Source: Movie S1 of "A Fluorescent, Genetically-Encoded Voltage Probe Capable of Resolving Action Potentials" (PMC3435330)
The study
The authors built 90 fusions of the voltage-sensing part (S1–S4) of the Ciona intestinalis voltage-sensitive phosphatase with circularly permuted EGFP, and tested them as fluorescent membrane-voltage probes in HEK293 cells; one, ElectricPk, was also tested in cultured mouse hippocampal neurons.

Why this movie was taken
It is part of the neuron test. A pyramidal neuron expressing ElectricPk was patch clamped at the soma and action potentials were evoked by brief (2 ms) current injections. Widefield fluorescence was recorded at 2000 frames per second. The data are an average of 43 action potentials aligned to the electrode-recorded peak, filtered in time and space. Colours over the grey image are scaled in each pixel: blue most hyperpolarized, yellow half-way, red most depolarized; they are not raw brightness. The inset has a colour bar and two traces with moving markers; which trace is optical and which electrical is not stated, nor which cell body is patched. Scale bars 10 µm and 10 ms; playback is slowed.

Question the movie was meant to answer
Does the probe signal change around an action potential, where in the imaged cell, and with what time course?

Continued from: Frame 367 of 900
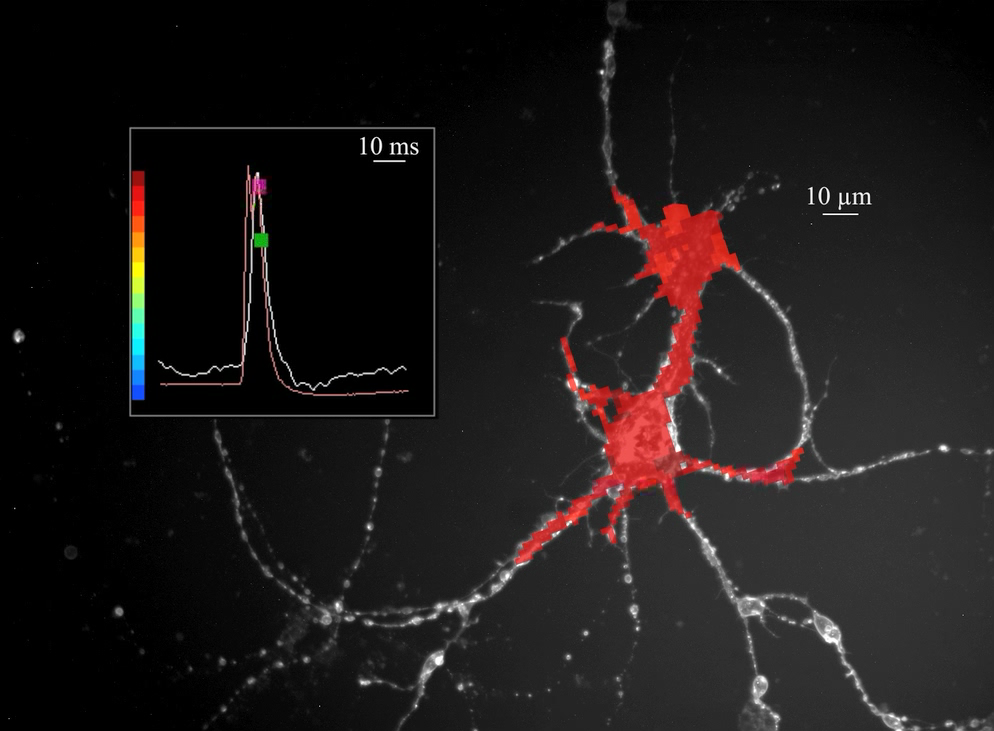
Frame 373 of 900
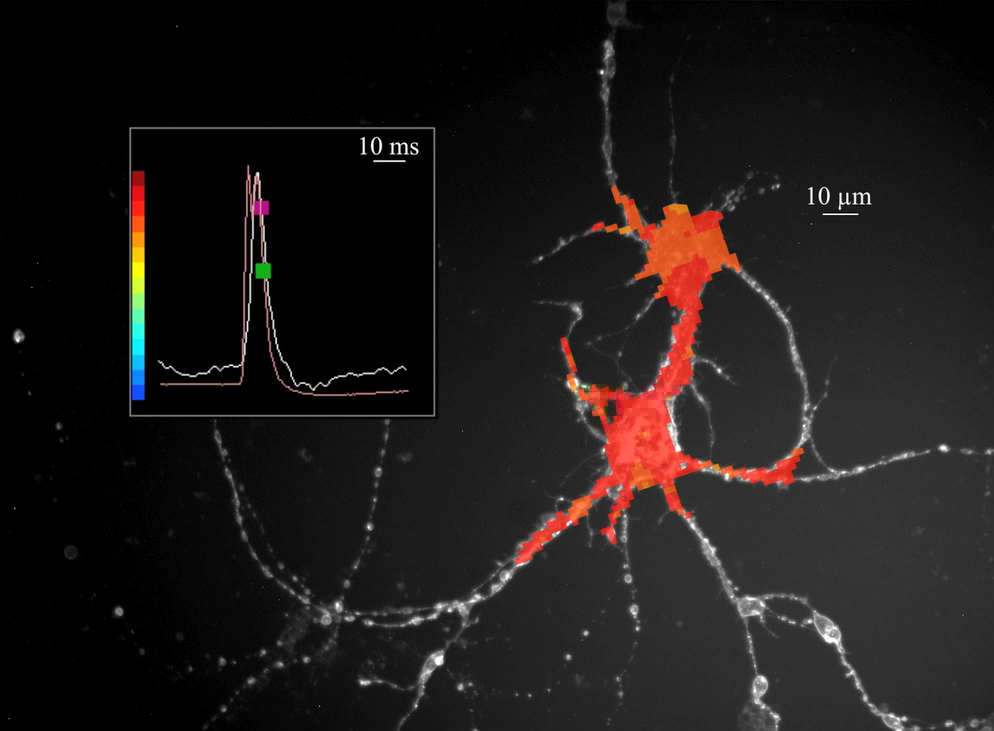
The neuron keeps repolarizing at an almost steady rate, and ElectricPk's return speeds up to nearly match it. In probably one 0.5 ms sample, the likely electrode trace falls from about 69% to 54% of its height, as expected while potassium current dominates a largely inactivated sodium current. The likely optical trace drops from about 94% to 82%, a level the voltage passed two samples earlier. The lag thus stays near 1 ms, suggesting that S4 return and cpEGFP relaxation are not falling further behind so far.

Both somata, the linking process and most mapped neurites decline, but most of the upper soma is now a step or so below the lower. Its small lead has persisted and become coherent, making my earlier "scattered noise" reading less secure. The upper cell may repolarize slightly sooner, but the boundary cuts across its nearly isopotential soma, so spatially filtered noise, per-pixel scaling and coarse colour steps could still exaggerate the difference.

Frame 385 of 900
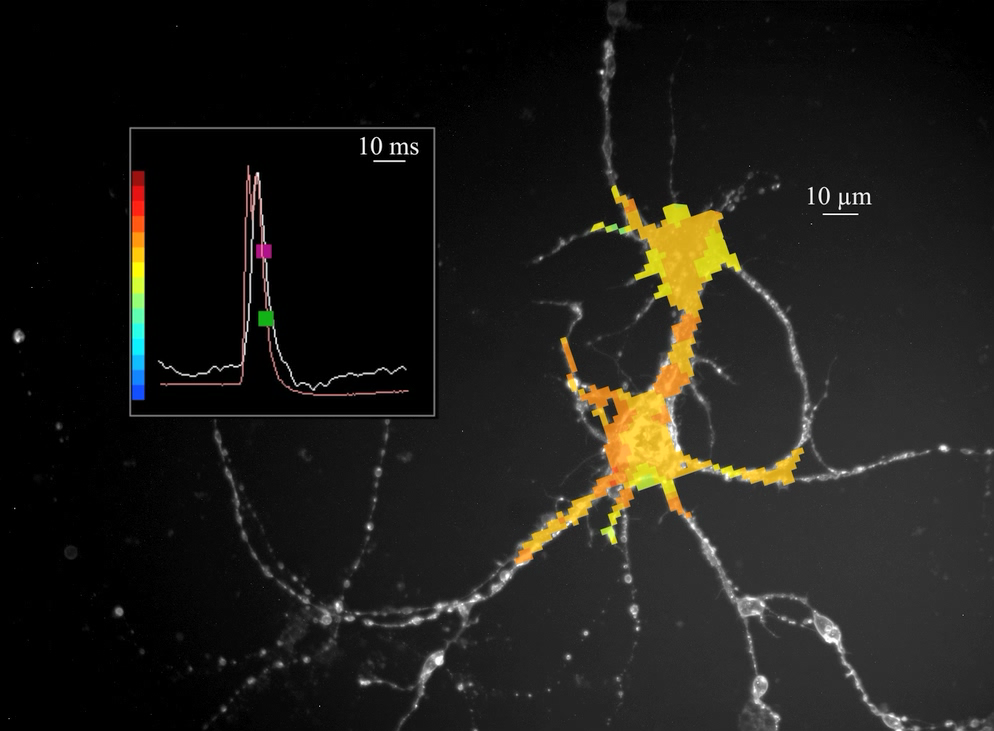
The neuron is still repolarizing, but its fall is slowing, and ElectricPk follows at a nearly steady rate. Over probably two 0.5 ms samples, the likely electrode trace drops from about 54% to 41% and then 31% of its height. This is expected as voltage nears the potassium reversal potential, where the driving force for outward current shrinks and some potassium channels probably begin closing. The likely optical trace falls from about 82% to 61%, a level the voltage passed roughly 1.2 ms earlier. The lag is thus probably lengthening slightly, as if S4 return or cpEGFP relaxation were a little slower than activation, though reading error and filtering could explain it.

Both somata, the linking process and the mapped neurites fall together. The upper soma stays slightly ahead, but the lower soma's bottom edge has now dropped further than most of it, while its flank remains high. Differences within one nearly isopotential soma therefore match those between cells, weakening the case for earlier repolarization of the upper cell.

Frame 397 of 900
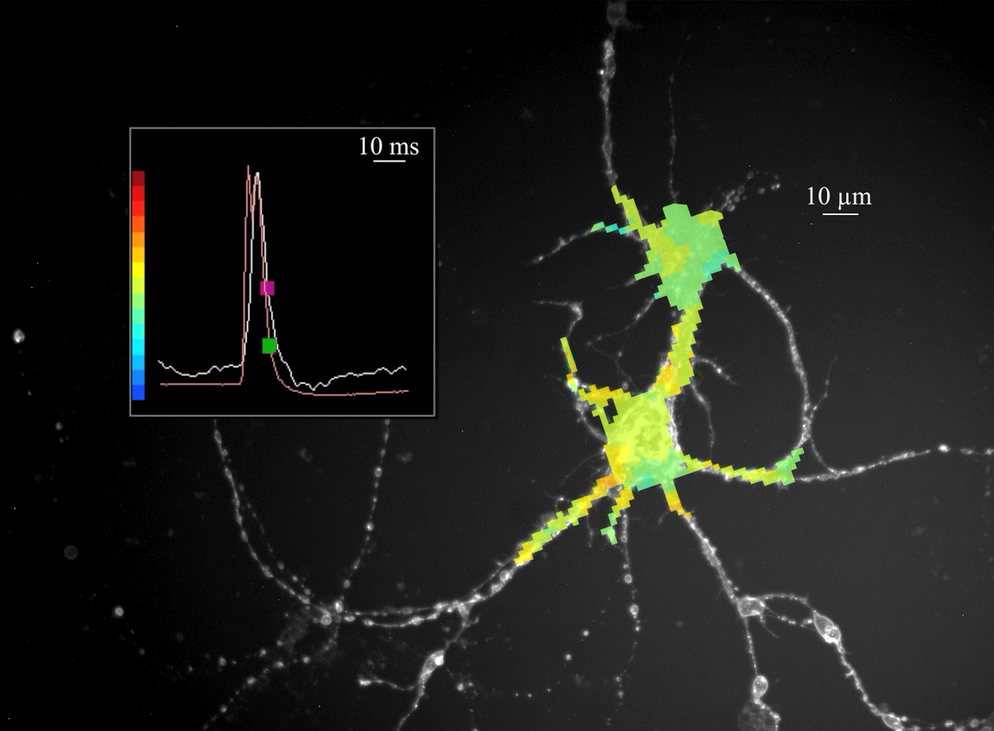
The neuron's repolarization is slowing further as it nears rest, and ElectricPk now lags it more clearly. Over probably two 0.5 ms samples, the likely electrode trace eases from about 31% to 24% and then 18% of its height, consistent with shrinking driving force and potassium channels closing. The likely optical trace still falls faster, from about 61% to 51% and then 42%, a level the voltage passed roughly 1.5 ms earlier.

This supports the lengthening lag suggested in the last note. It does not require slower S4 return than activation, because any sensor with a fixed response time, or the time filter, would increasingly trail a decay that flattens.

Both somata, the linking process and most mapped neurites fall together to around or just below half-way. The upper soma remains about one step ahead of the lower soma's centre, but the lower soma's bottom edge is at least as low while its flank stays higher, so a difference between the cells is still unproven.

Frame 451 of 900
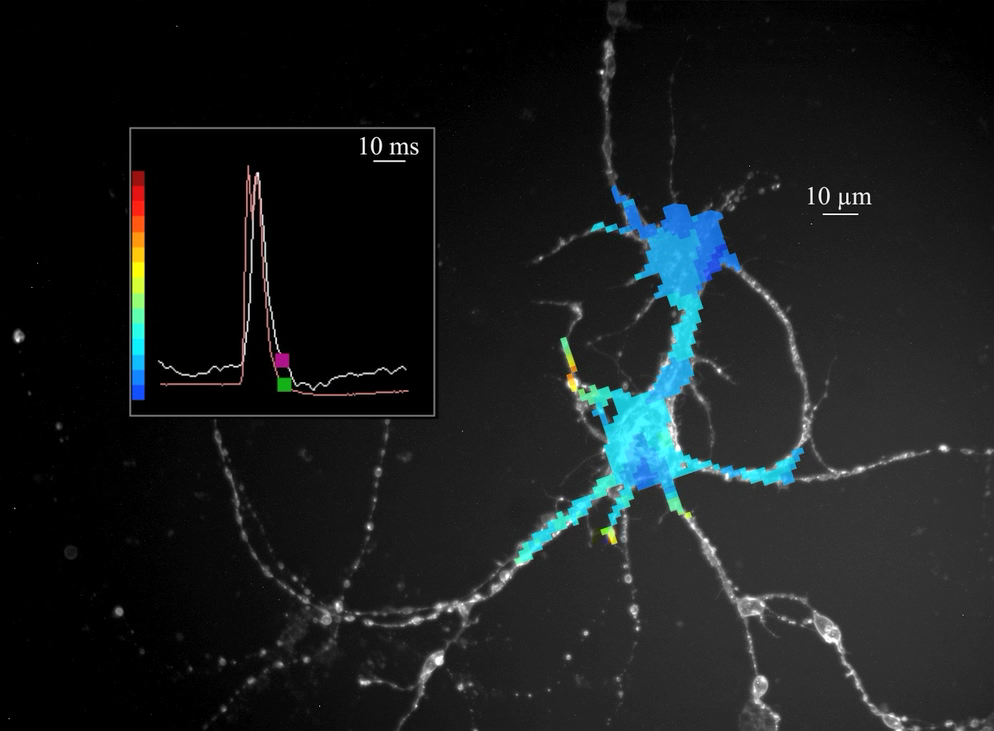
The neuron has finished repolarizing, while ElectricPk is still completing its return. Over about 4.5 ms, the likely electrode trace falls from 18% of its height to its pre-spike level. It flattens as it goes, consistent with little driving force left for potassium and channels closing. The likely optical trace drops from about 42% to 4%, first quickly and then more gently. Voltage passed that last level about 2 ms earlier, so the apparent lag has grown only a little more. Slow S4 return or cpEGFP relaxation may contribute, but 4% is no bigger than the pre-spike drift, so this tail cannot measure sensor kinetics.

Both somata, the linking process and most neurites approach their hyperpolarized ends together. The upper soma stays lower than most of the lower one, but the lower soma's bottom patch nearly matches it; a baseline offset could mimic earlier repolarization. The tip beside the lower soma turns back up as the interval ends and another stays near half-way; with the electrode quiet, both are probably noise.

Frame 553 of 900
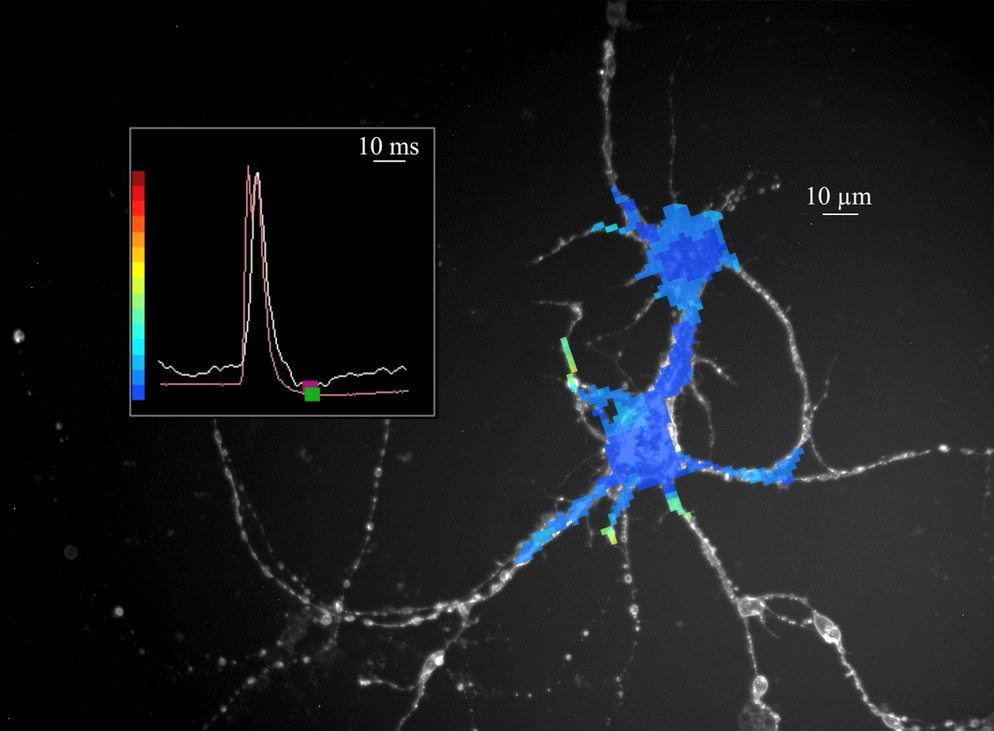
The neuron now dips below its resting voltage, an afterhyperpolarization. Over about 9 ms the likely electrode trace slides from its pre-spike level to roughly 5% of spike height below it, then flattens. Potassium channels that opened during the spike and close slowly probably hold the membrane there, since sodium channels are no longer opposing them.

ElectricPk keeps falling, levels off within about 5 ms, and then wavers 6–8% of its spike response below its pre-spike mean, lower than at any earlier moment. Both somata, the linking process and the thicker neurites share this dip. That fits S4 resting further toward its hyperpolarized state, but the baseline had already wandered by about 7% with the voltage flat, so the optical evidence for an afterhyperpolarization is only suggestive.

The upper soma reaches the hyperpolarized end first, but its edges then lift while the lower soma deepens, so their order reverses again and supports no real difference between the cells. Two neurite tips flare almost to their depolarized extremes while the electrode reads slightly below rest, then subside, which strengthens the noise reading.

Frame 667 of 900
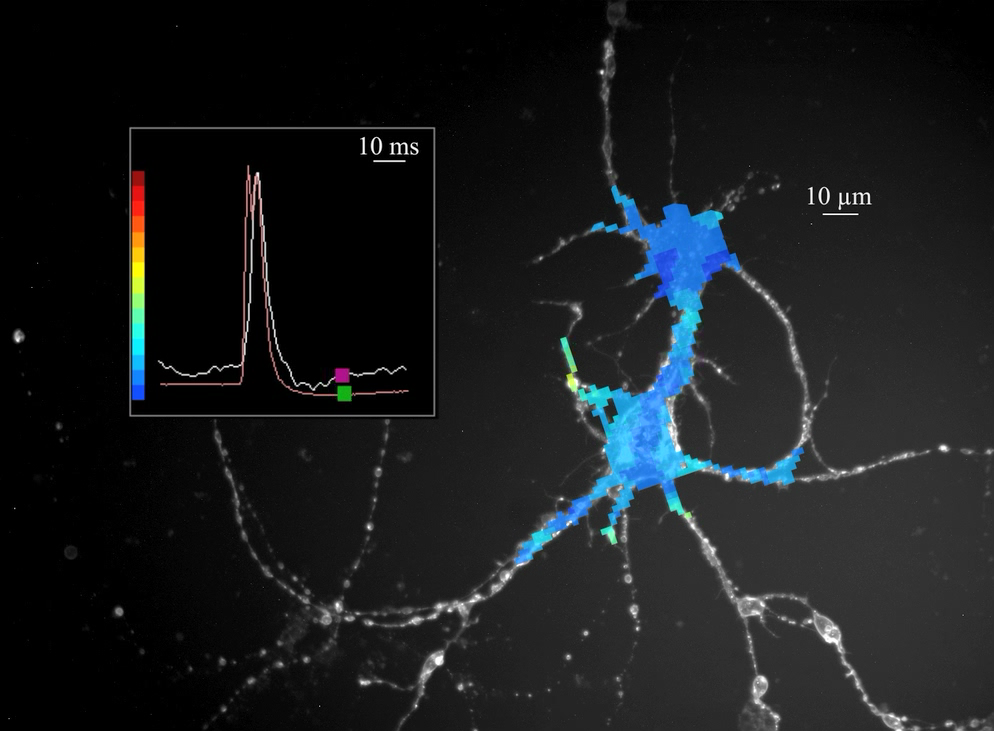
The neuron stays in its afterhyperpolarization, but ElectricPk no longer matches it. For about 10 ms the likely electrode trace remains almost flat, roughly 5% of spike height below rest. Slowly closing potassium channels probably sustain this, with leak and pump currents barely beginning to restore the resting voltage.

The likely optical trace nevertheless climbs by about 5% of its spike response, back to around its pre-spike level. S4 following the recorded voltage should have stayed put, so this is probably slow optical drift. It weakens my last note's suggestion that the optical dip reported the afterhyperpolarization.

The rise is uneven: the lower soma moves up a few steps and then eases, while the upper soma stays near its hyperpolarized end. The lower cell could be recovering sooner if the upper one is patched, but a change this small cannot show that. Two thin neurite tips beside the lower soma flare toward their depolarized end and subside within a few milliseconds, again probably noise.

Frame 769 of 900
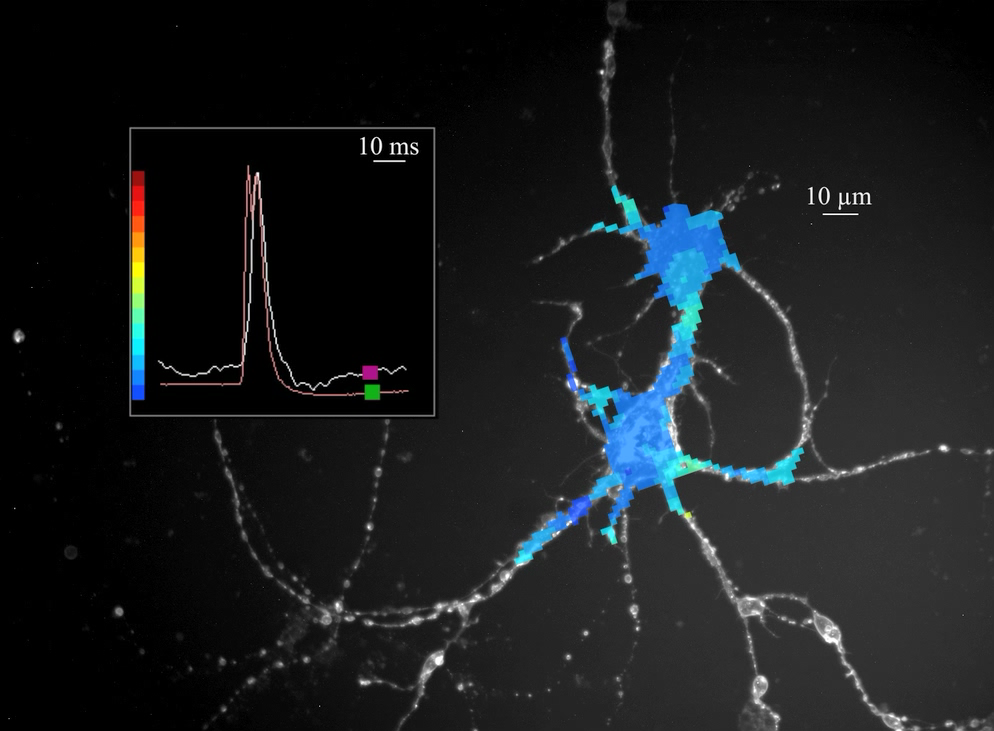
The neuron is just beginning to leave its afterhyperpolarization. Over about 9 ms the likely electrode trace creeps up by roughly 1% of spike height and is still about 4% below rest. Such a slow return would be expected as lingering potassium channels close and leak current regains control, though the traces cannot identify the channels.

The likely ElectricPk trace rises by only 1–2%, which is within its drift, so it does not independently show this recovery. The lower soma sinks back toward its hyperpolarized end, while the part of the upper soma beside the linking process lifts a step or so. This reversal argues against my last note's possibility that the lower cell was recovering sooner.

One neurite tip below the lower soma flares almost to its depolarized extreme and subsides within several milliseconds, while the tip on the soma's other side falls from half-way to its hyperpolarized end. A local dendritic spike is unlikely to survive averaging unless locked to the evoked spike, so weak signal remains the better explanation.

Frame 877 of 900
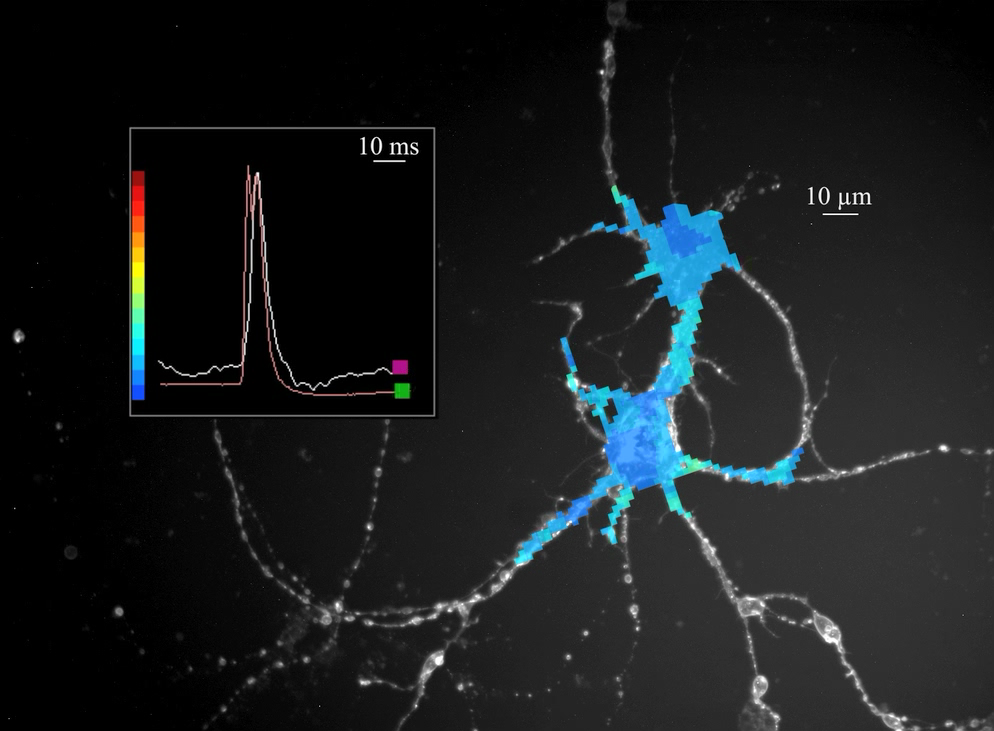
The neuron is still recovering from its afterhyperpolarization as the recording nears its end. Over about 9 ms the likely electrode trace creeps up by only 1% or less of spike height and remains 3–4% below rest, as expected if the last slow potassium channels are closing while leak current restores the resting voltage.

The likely ElectricPk trace wavers and ends about 3% higher, within its pre-spike range although the membrane is still below rest. Changes this small are therefore probably drift, not S4 movement.

The lower soma lifts slightly and sinks back, while the upper soma's rim ends slightly higher than its core. A thin neurite beside the lower soma rises part-way to its mid-range and falls again without any electrical counterpart, as noise would. Only the spike itself moved both somata, the linking process and the neurites together well beyond baseline drift, so it remains the one convincing voltage response here. The shared dip that followed it has gone while the membrane stays hyperpolarized, so the afterhyperpolarization is not reliably resolved optically.

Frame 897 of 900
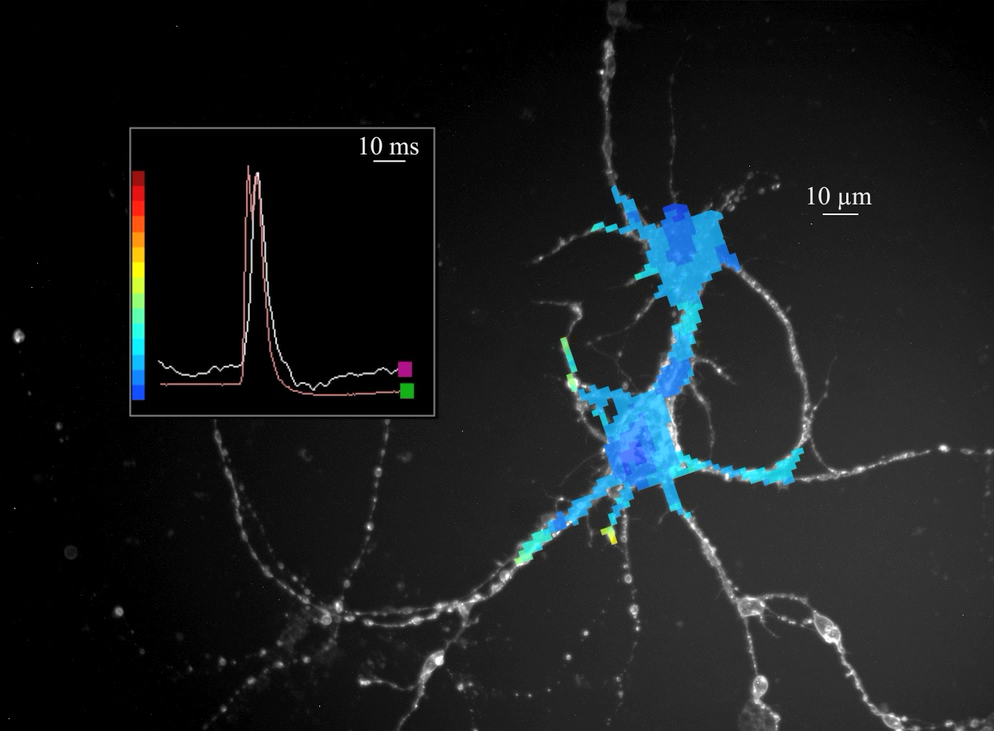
The neuron is still in the tail of its afterhyperpolarization as the recording ends. Over about 1.5 ms the likely electrode trace stays flat, roughly 3% of spike height below rest, so any potassium channel closure or leak-driven recovery is too slow to show here. The likely ElectricPk trace slips by about 1%, which is within its drift.

Three neurite tips around the lower soma nevertheless climb toward half-way. Other neurites and the lower part of the linking process sink, and the cores of both somata deepen by about a step. With the recorded voltage steady and neighbouring membrane moving in opposite directions, this is probably noise, perhaps enlarged where the time filter runs out of data, rather than dendritic depolarization.

This movie therefore supports ElectricPk reporting the averaged spike in somata and nearby neurites with a lag of about 1 ms near the peak. It does not resolve propagation, regional spike size or the afterhyperpolarization.

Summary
A brief somatic current depolarizes a pyramidal neuron until, as known from other work, sodium channels drive a spike and potassium channels repolarize it. ElectricPk should follow as S4 moves and strains cpEGFP. Counting about 0.083 ms per movie frame, the electrode stays flat for about 24 ms. Its first sharp peak (26.5 ms, frame 319) is probably the current step, largely pipette voltage; the spike itself then rises and crests at about 29 ms (frame 349). ElectricPk reaches its maximum at 29.5–30 ms, while both somata, the linking process and the mapped neurites approach their depolarized extremes nearly together. The membrane repolarizes by about 37 ms (before frame 451), with ElectricPk trailing by roughly 1 ms at first and up to 2 ms as the decay flattens. The electrode then shows an afterhyperpolarization of about 5% of spike height, still 3–4% below rest near 75 ms. ElectricPk dips 6–8% below its pre-spike mean but drifts back while the voltage stays low. Trace identities are inferred from noise and timing.

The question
The movie answers it partly. The probe signal clearly changes with the averaged spike: frame 1 is near baseline, frames 343–367 show the rise and crest, and frame 451 the return. The response appears in both somata, the process joining them and the nearby neurites; membrane outside the mapped region is untested. ElectricPk peaks about one 0.5 ms sample after voltage, falls about 1 ms behind it, and spans roughly 5 ms at half height. Filtering and sampling limit these figures. Per-pixel scaling hides regional amplitude and the direction of the brightness change (a review gives ElectricPk a response of only −1.2% per 100 mV; PMC6747460), and averaging leaves single-spike detection untested. Propagation between regions is not resolved.

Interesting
1. Both somata respond nearly together, although the patched one is unidentified: they cross half-rise within about 0.1 ms and half-decay within about 0.3 ms, both less than one sample (frames 331–391). They could be electrically coupled, or one could merely receive the other's scattered light. A chemical synapse is less likely, because in cortical pairs a monosynaptic response typically begins about 1–5 ms after the presynaptic spike (PMC11011503). The shared timing is fairly certain; the cause is not. Patching both cells, blocking gap junctions or synapses, and confocal imaging would separate these.

2. ElectricPk's lag grows from about 1 ms to nearly 2 ms during the decay (frames 367–451). Slower S4 return or cpEGFP relaxation is not needed: a single response time of about 1 ms, filter included, reproduces both rise and decay if only about a fifth of the first electrode peak is counted as membrane voltage. Reported on and off times are also similar, about 2.2 and 2.1 ms (PMC6747460). I have low confidence in slower return. Voltage steps in both directions, with unfiltered recording, would test it.

3. The electrode's afterhyperpolarization lasts over 30 ms. The optical signal dips with it in both somata (to frame 553), then returns to its pre-spike range while the voltage stays low (frames 667–897). Slow potassium channels probably sustain the hyperpolarization; in hippocampal CA1 pyramidal cells, SK and Kv7 channels contribute to an afterhyperpolarization lasting 50–100 ms (PMC8730529). The optical dip may be a real response later masked by drift, or drift throughout. The mismatch is moderately certain. Channel blockers, small hyperpolarizing steps and averaged no-spike trials would help.

